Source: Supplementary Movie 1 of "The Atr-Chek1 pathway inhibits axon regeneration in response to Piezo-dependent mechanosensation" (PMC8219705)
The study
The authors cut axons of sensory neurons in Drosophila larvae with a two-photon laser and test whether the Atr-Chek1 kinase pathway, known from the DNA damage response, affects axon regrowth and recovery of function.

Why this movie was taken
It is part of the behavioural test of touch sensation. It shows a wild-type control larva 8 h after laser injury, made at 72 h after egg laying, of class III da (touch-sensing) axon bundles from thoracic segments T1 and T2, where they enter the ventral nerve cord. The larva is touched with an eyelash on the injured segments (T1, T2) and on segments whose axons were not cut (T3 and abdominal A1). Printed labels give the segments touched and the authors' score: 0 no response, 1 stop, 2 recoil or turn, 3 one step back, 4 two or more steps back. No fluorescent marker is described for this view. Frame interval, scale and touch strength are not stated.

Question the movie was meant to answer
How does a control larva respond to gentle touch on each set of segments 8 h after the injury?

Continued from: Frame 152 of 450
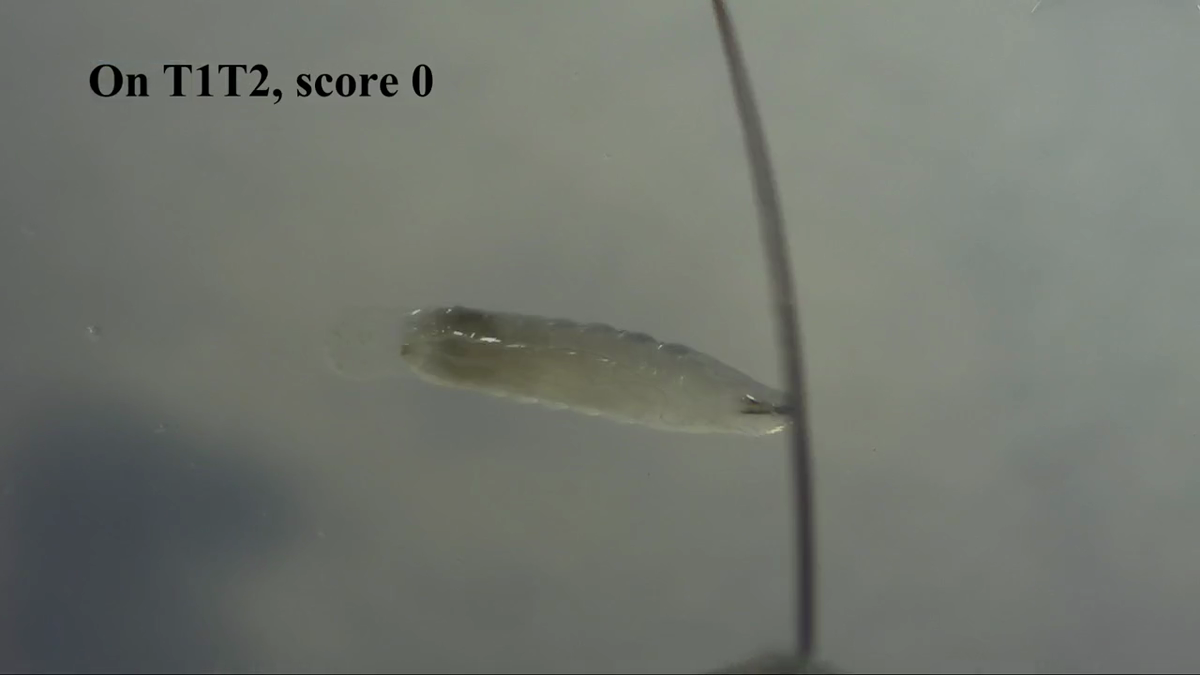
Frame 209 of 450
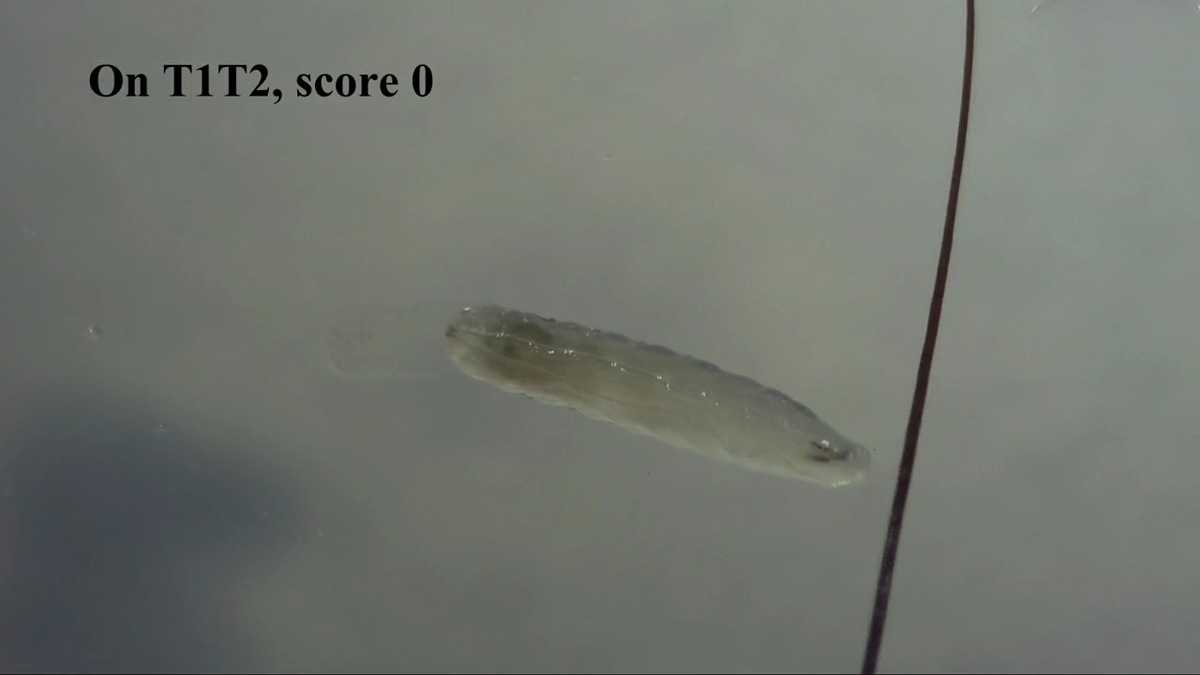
The larva carries on forward with no delayed retreat. Measured against fixed substrate marks, its head gains about a fifth of a body length and its tail roughly half as much, so the body lengthens again after the earlier shortening. This looks like the rest of a forward stride, with posterior muscles relaxing as anterior segments extend, although no travelling contraction can be followed. The advance comes mostly mid-interval, then nearly stops.

The head end also cycles: it is rounded once clear of the hair, narrow with the mouth hooks at the tip as it surges, then rounded again with the hooks drawn back. Because the narrow shape recurs without contact, head muscles can make it themselves, and the hair need not explain the earlier taper.

The body axis tilts slightly to one side, probably mild steering rather than a touch-evoked turn. The eyelash is withdrawn and brought back near the head without touching it, so this pause is not a response to a new contact. Forward crawling after touch supports the score of 0 and shows that the locomotor circuit works.

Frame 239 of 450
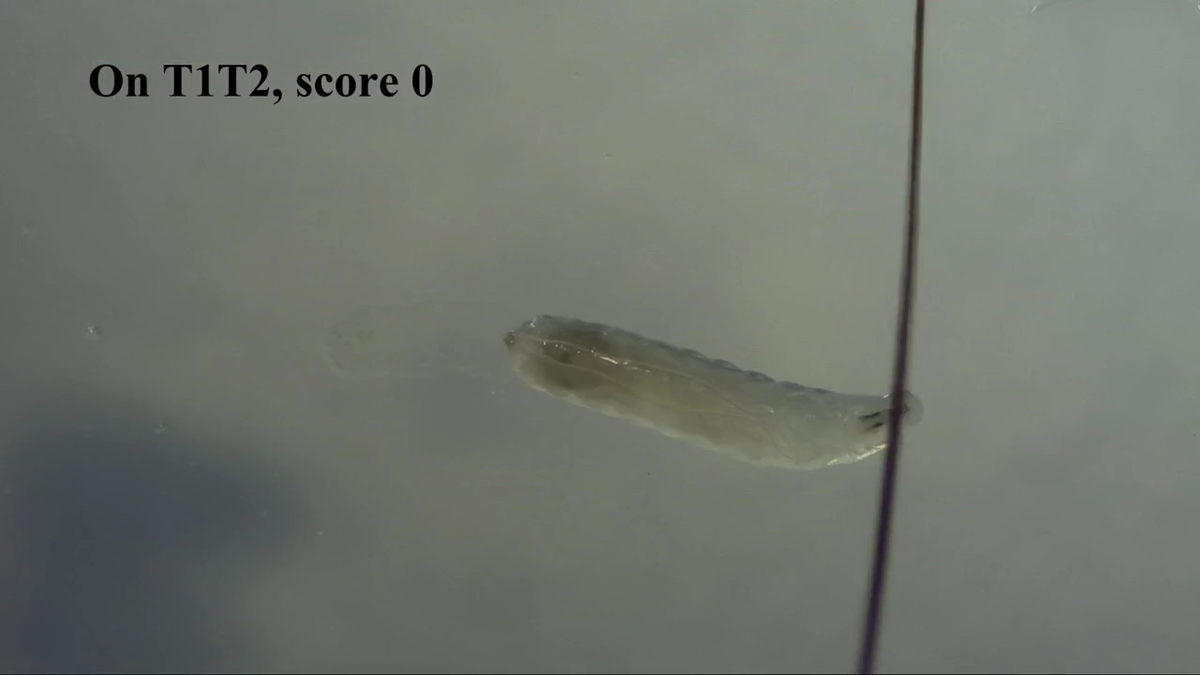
The larva steers to one side as it takes another partial stride, then keeps its head out when the eyelash reaches it. The head swings away from the trunk axis while the hair is still clear, so this bend is probably spontaneous steering, with anterior muscles contracting more on the inner side of the curve, and not a touch-evoked turn. Meanwhile the tail advances by about a seventh of a body length. The body first shortens, with the head broad and rounded, then the head narrows and shoots forward, the same tail-first, head-later order as in the earlier stride.

The hair then slides back over the tip and lies across the front of the mouth hooks. The head neither withdraws nor bends further, and the tail takes no backward step. The tail does halt around contact, but it was already slowing, so a normal pause between strides is as likely as a "stop". Contact at the mouth end, ahead of clear T1 or T2, again makes this limited support for a score of 0.

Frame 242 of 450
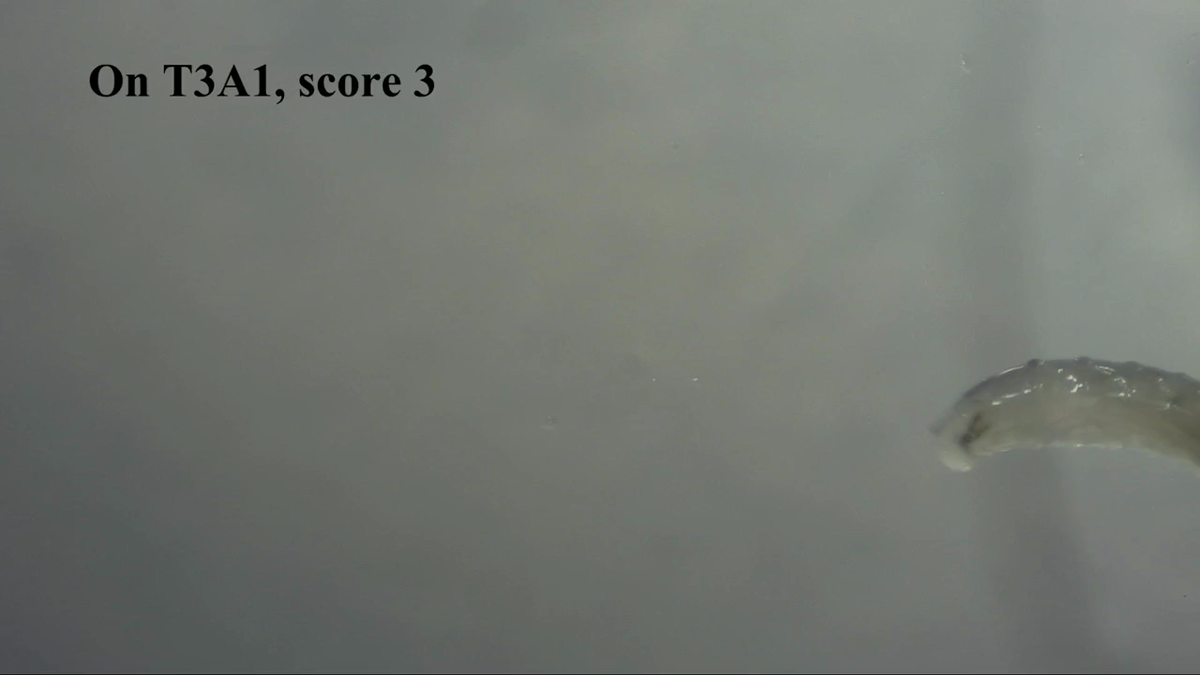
The larva shows no late retreat from the T1/T2 touch: over the last two frames before the scene changes, its head stays extended beneath the eyelash, its mouth hooks do not draw back and its tail holds its place. That agrees with the score of 0, within the limits of contact at the mouth end.

The movie then cuts to the T3/A1 test, so the reversed heading and new posture are not a turn. The larva, presumably the same animal, has its head bent to one side, with the mouth hooks just behind the rounded tip and the rear of the body out of view. Only a broad, blurred shadow, probably of the eyelash, crosses near the head, so contact is not evident and the bend may be a spontaneous head sweep.

T3 and A1 neurons keep their axons, so a touch there should still reach the cord and recruit a backward wave. The printed score of 3, one step back, announces such a response, but it has not yet been seen.

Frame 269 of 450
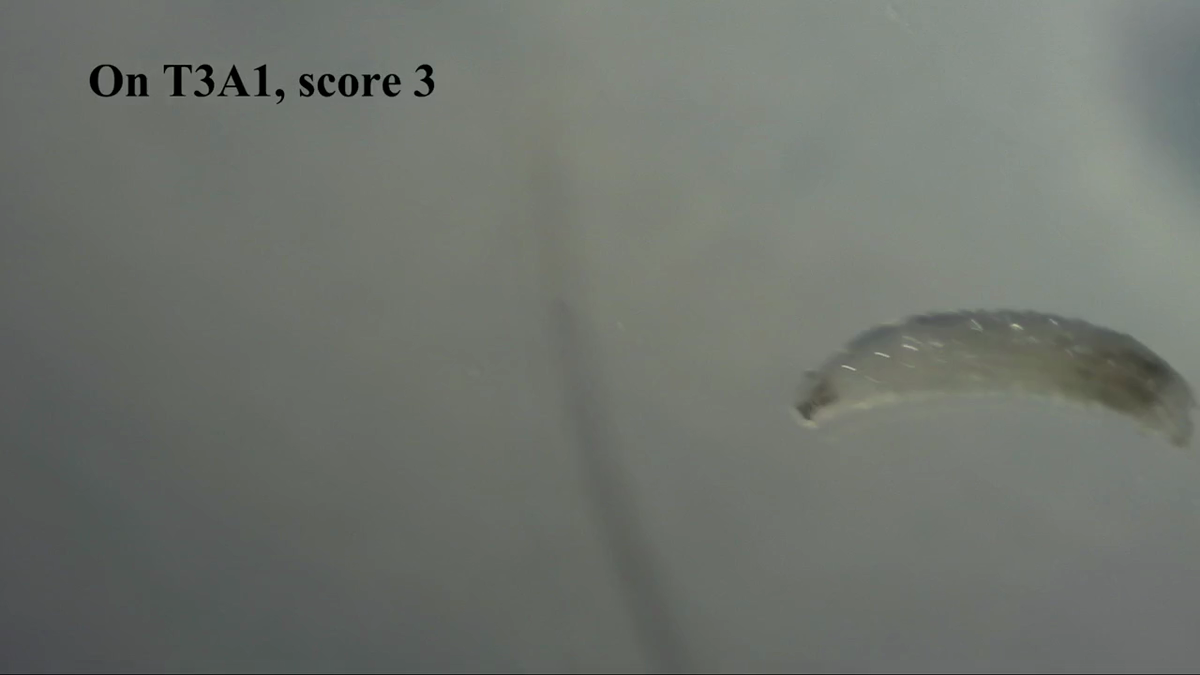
The larva pushes its head forward and then pauses, before any touch on T3 or A1 can be seen. Over the first frames the broad, rounded head end narrows, the mouth hooks slide to the very tip, and the head gains roughly a seventh of a body length while substrate marks stay fixed. This repeats the head extension seen during the T1/T2 test. Anterior muscles probably squeeze the segments and drive internal fluid forward, either as the end of a stride or as a reach between strides; the tail was out of view, so the two cannot be separated.

The head then stays extended and nearly still, without turning or recoiling. The later shift of the whole larva, with smeared highlights, is mostly the view moving, which brings the rear of the curved body into sight.

The eyelash, still out of focus, ends well ahead of the head. The pause is therefore not evidently a "stop" response, and the step back scored as 3 has not yet appeared.

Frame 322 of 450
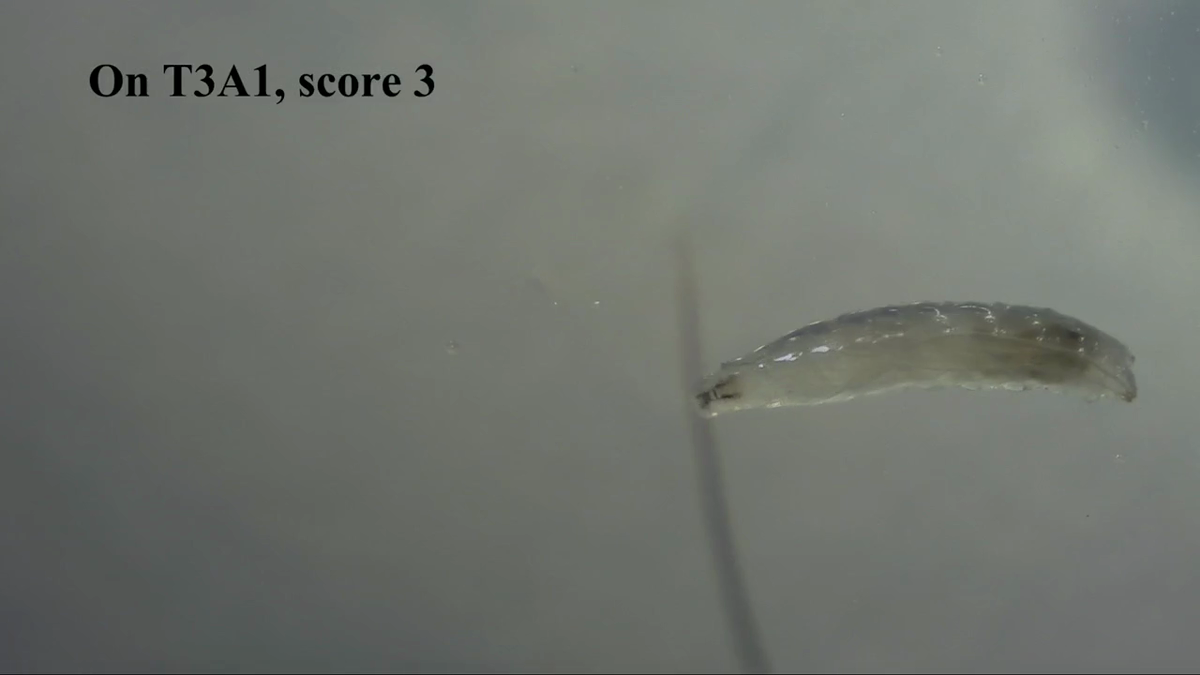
The larva keeps creeping forward and straightening, with no step back yet. Against fixed substrate marks, its head gains about a sixth of a body length and its tail roughly half as much. The curved trunk flattens and lengthens slightly, probably as anterior segments extend and muscle tension evens out between the two sides. Most of the advance comes early, then the animal nearly stops.

The first eyelash overlap begins near the mouth hooks and lies about a tenth of a body length behind the tip as the head narrows and pushes past it. That is probably around T1, ahead of T3 and A1, so the lack of recoil does not show that spared neurons failed. If anything, it repeats the silence of the injured segments, though the hair is blurred and no dent is visible.

The hair then withdraws and returns to the head tip. The pause begins while it is clear, so this looks like a rest between strides rather than a "stop". The response scored 3 is still to come.

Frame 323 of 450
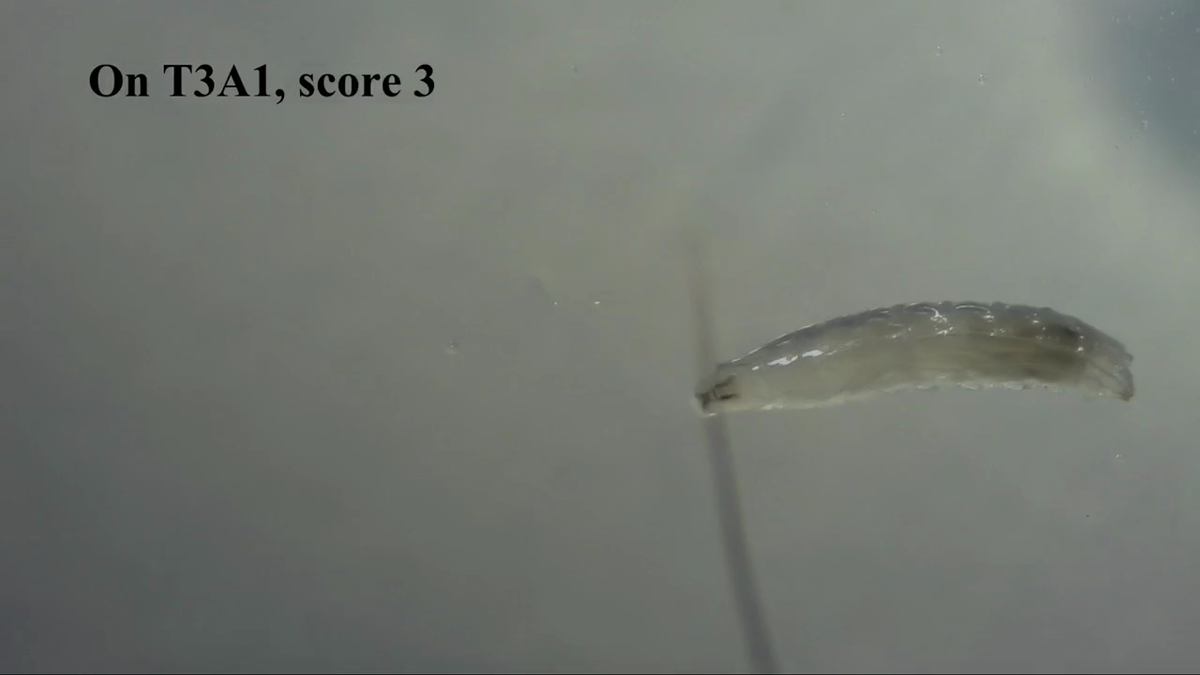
The larva holds its extended pause as the eyelash slides about a hundredth of a body length back from the head tip, onto the level of the mouth hooks. The hooks stay at the leading end, the anterior segments neither shorten nor bend, and the trunk keeps its curve with no backward wave. Any tail movement is too small to separate from flicker.

The hair is still at the mouth end, well ahead of T3 and A1. Any touch here would mainly engage head sense organs, and the spared class III neurons have probably not yet been stimulated. The mouthparts also remain visible where the hair crosses, so it may be passing above or beneath the head without pressing on it. This stillness therefore says nothing against intact signalling from T3 and A1, and one frame step may be too short for a reaction to show. The backward step scored as 3 has still not appeared.

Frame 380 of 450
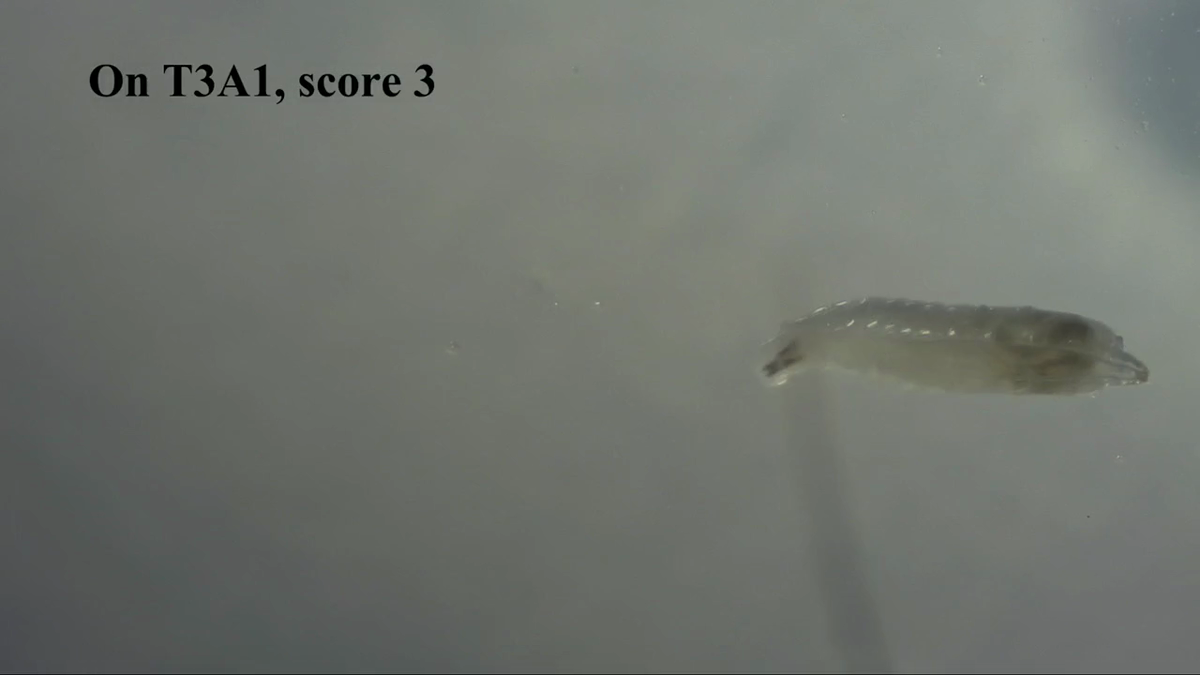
The larva now retreats, the first clear backward movement in this movie. It first takes another partial forward stride: the head shortens and rounds as the tail advances, then bends and pushes out past the hair. This leaves the eyelash, now in sharp focus, nearly a quarter of a body length behind the tip, probably at T3/A1. The larva holds almost still for as long as the hair lies there.

Retreat begins only as the hair leaves. The hair blurs as it lifts and sweeps forward over the anterior segments; by the time it reaches the head tip, the head is already pulling back. It withdraws by about three tenths of a body length against fixed substrate marks, then starts to edge forward again. The tail shifts back by less than a tenth and keeps creeping after the head has stopped. The body is left shorter, its rear swollen with dark gut and its tail tip narrowed.

This head-first order fits a backward wave, which in other work runs from head to tail, though no contraction can be followed. It matches the score of 3, one step back. Spared T3/A1 axons probably started it after a delay, but the hair's forward brush over the head could also have done so. Earlier silence to T1/T2 touch is unlikely to reflect general motor failure, although touch strength was not controlled visibly.

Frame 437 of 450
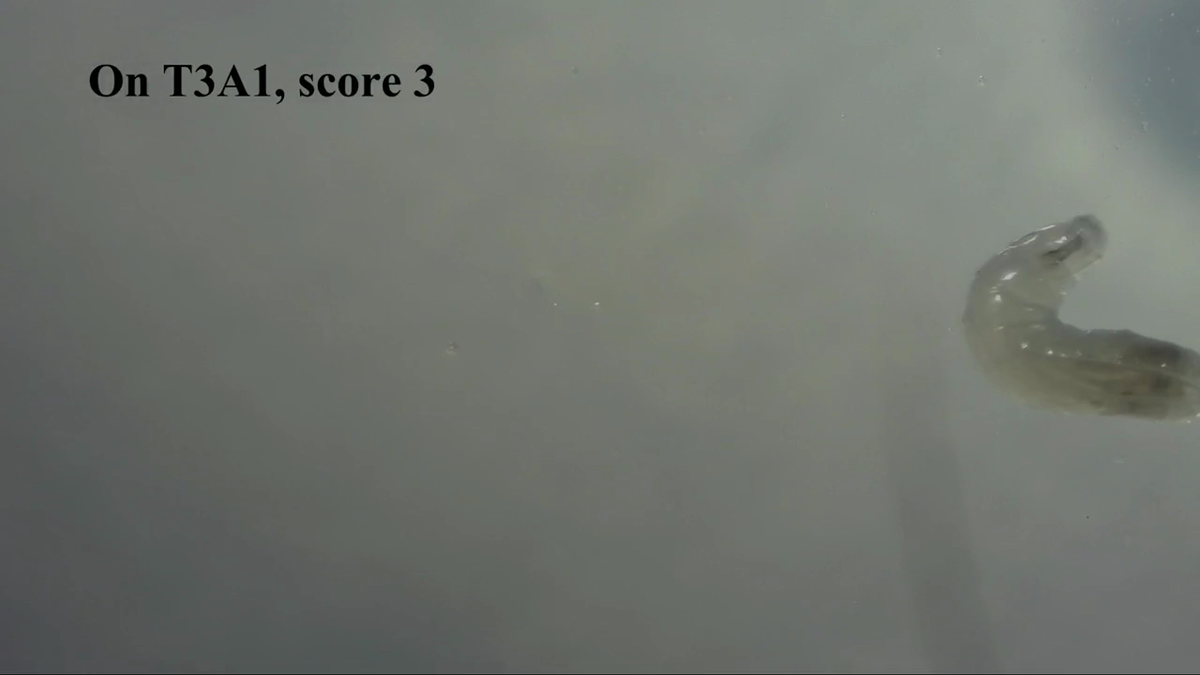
The larva turns its retreat into a reorientation: it backs up again, then bends away. It first lengthens, with the head pushing forward by somewhat less than a tenth of a body length, the tail slipping slightly back and dark gut spreading forward as the swollen rear relaxes. This is probably the first backward wave running out at the tail. Against fixed substrate marks, the head then quickly withdraws by about a third of a body length. The gut shifts rearward again and the tail leaves view, as expected for another backward wave.

Retreat then slows and the anterior segments swing round until the head points almost tailward, away from the side of the hair. Muscles on the inner side of the curve probably contract strongly. In other work, larvae touched on the head or thorax pull back, sometimes with whole reverse waves, then swing the head and pick a new direction (PMC3514245).

This second retreat looks like more than the single step scored as 3. The authors may have counted one movement as a recoil, or the hair may have touched anew: it again lies level with T3/A1, but so blurred that it is probably lifted. Either way, these circuits work.

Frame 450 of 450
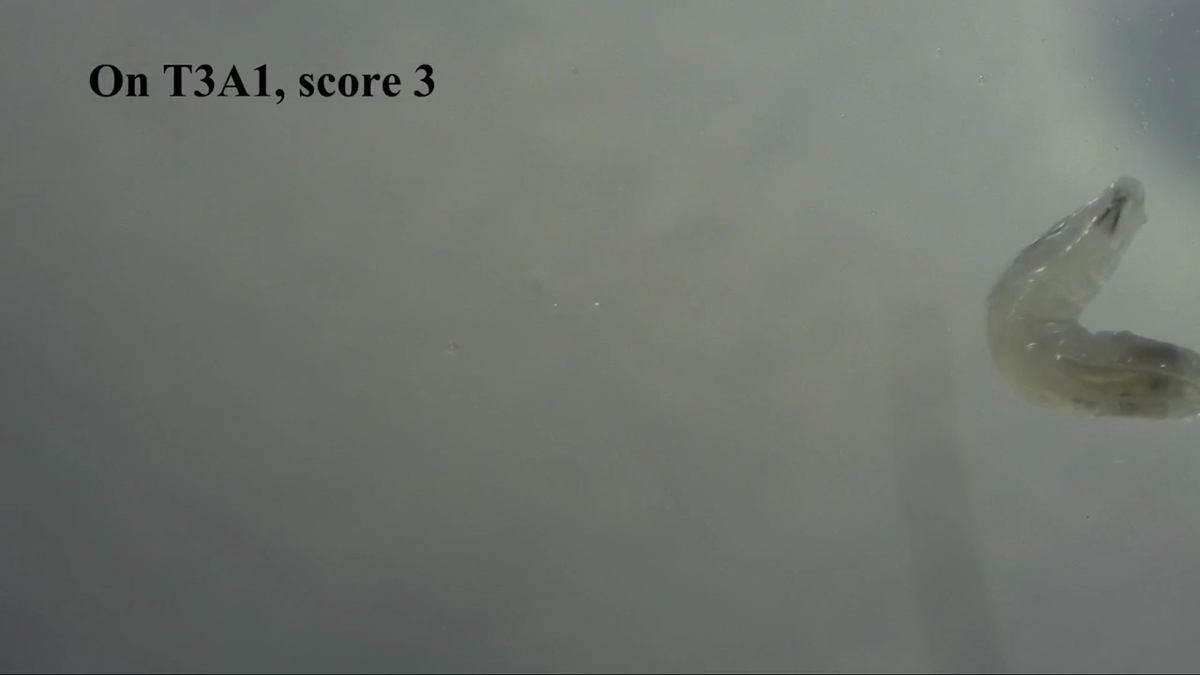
The larva has stopped retreating and is extending its head along the new heading, away from the side of the eyelash. The anterior segments lengthen and narrow, quickly at first and then more slowly, and the hairpin bend partly opens while the dark gut behind it holds its place against fixed substrate marks. Muscles on the inner side of the curve are probably relaxing as anterior muscles squeeze internal fluid into the head. The mouth hooks first reach the tip, then sit slightly behind a rounder end, and both become visible, which suggests the head is also rolling. No forward wave is visible, so crawling away has not been shown.

Overall, this control larva never backed up during the T1/T2 test, although its head once bent sharply under the hair; in the T3/A1 test it backed up and turned as the hair was lifted from those segments and swept past the head. That fits a local loss of touch input with motor circuits intact, as expected before much regrowth at 8 h. One animal with uncertain contact cannot prove it, and no axons are seen.

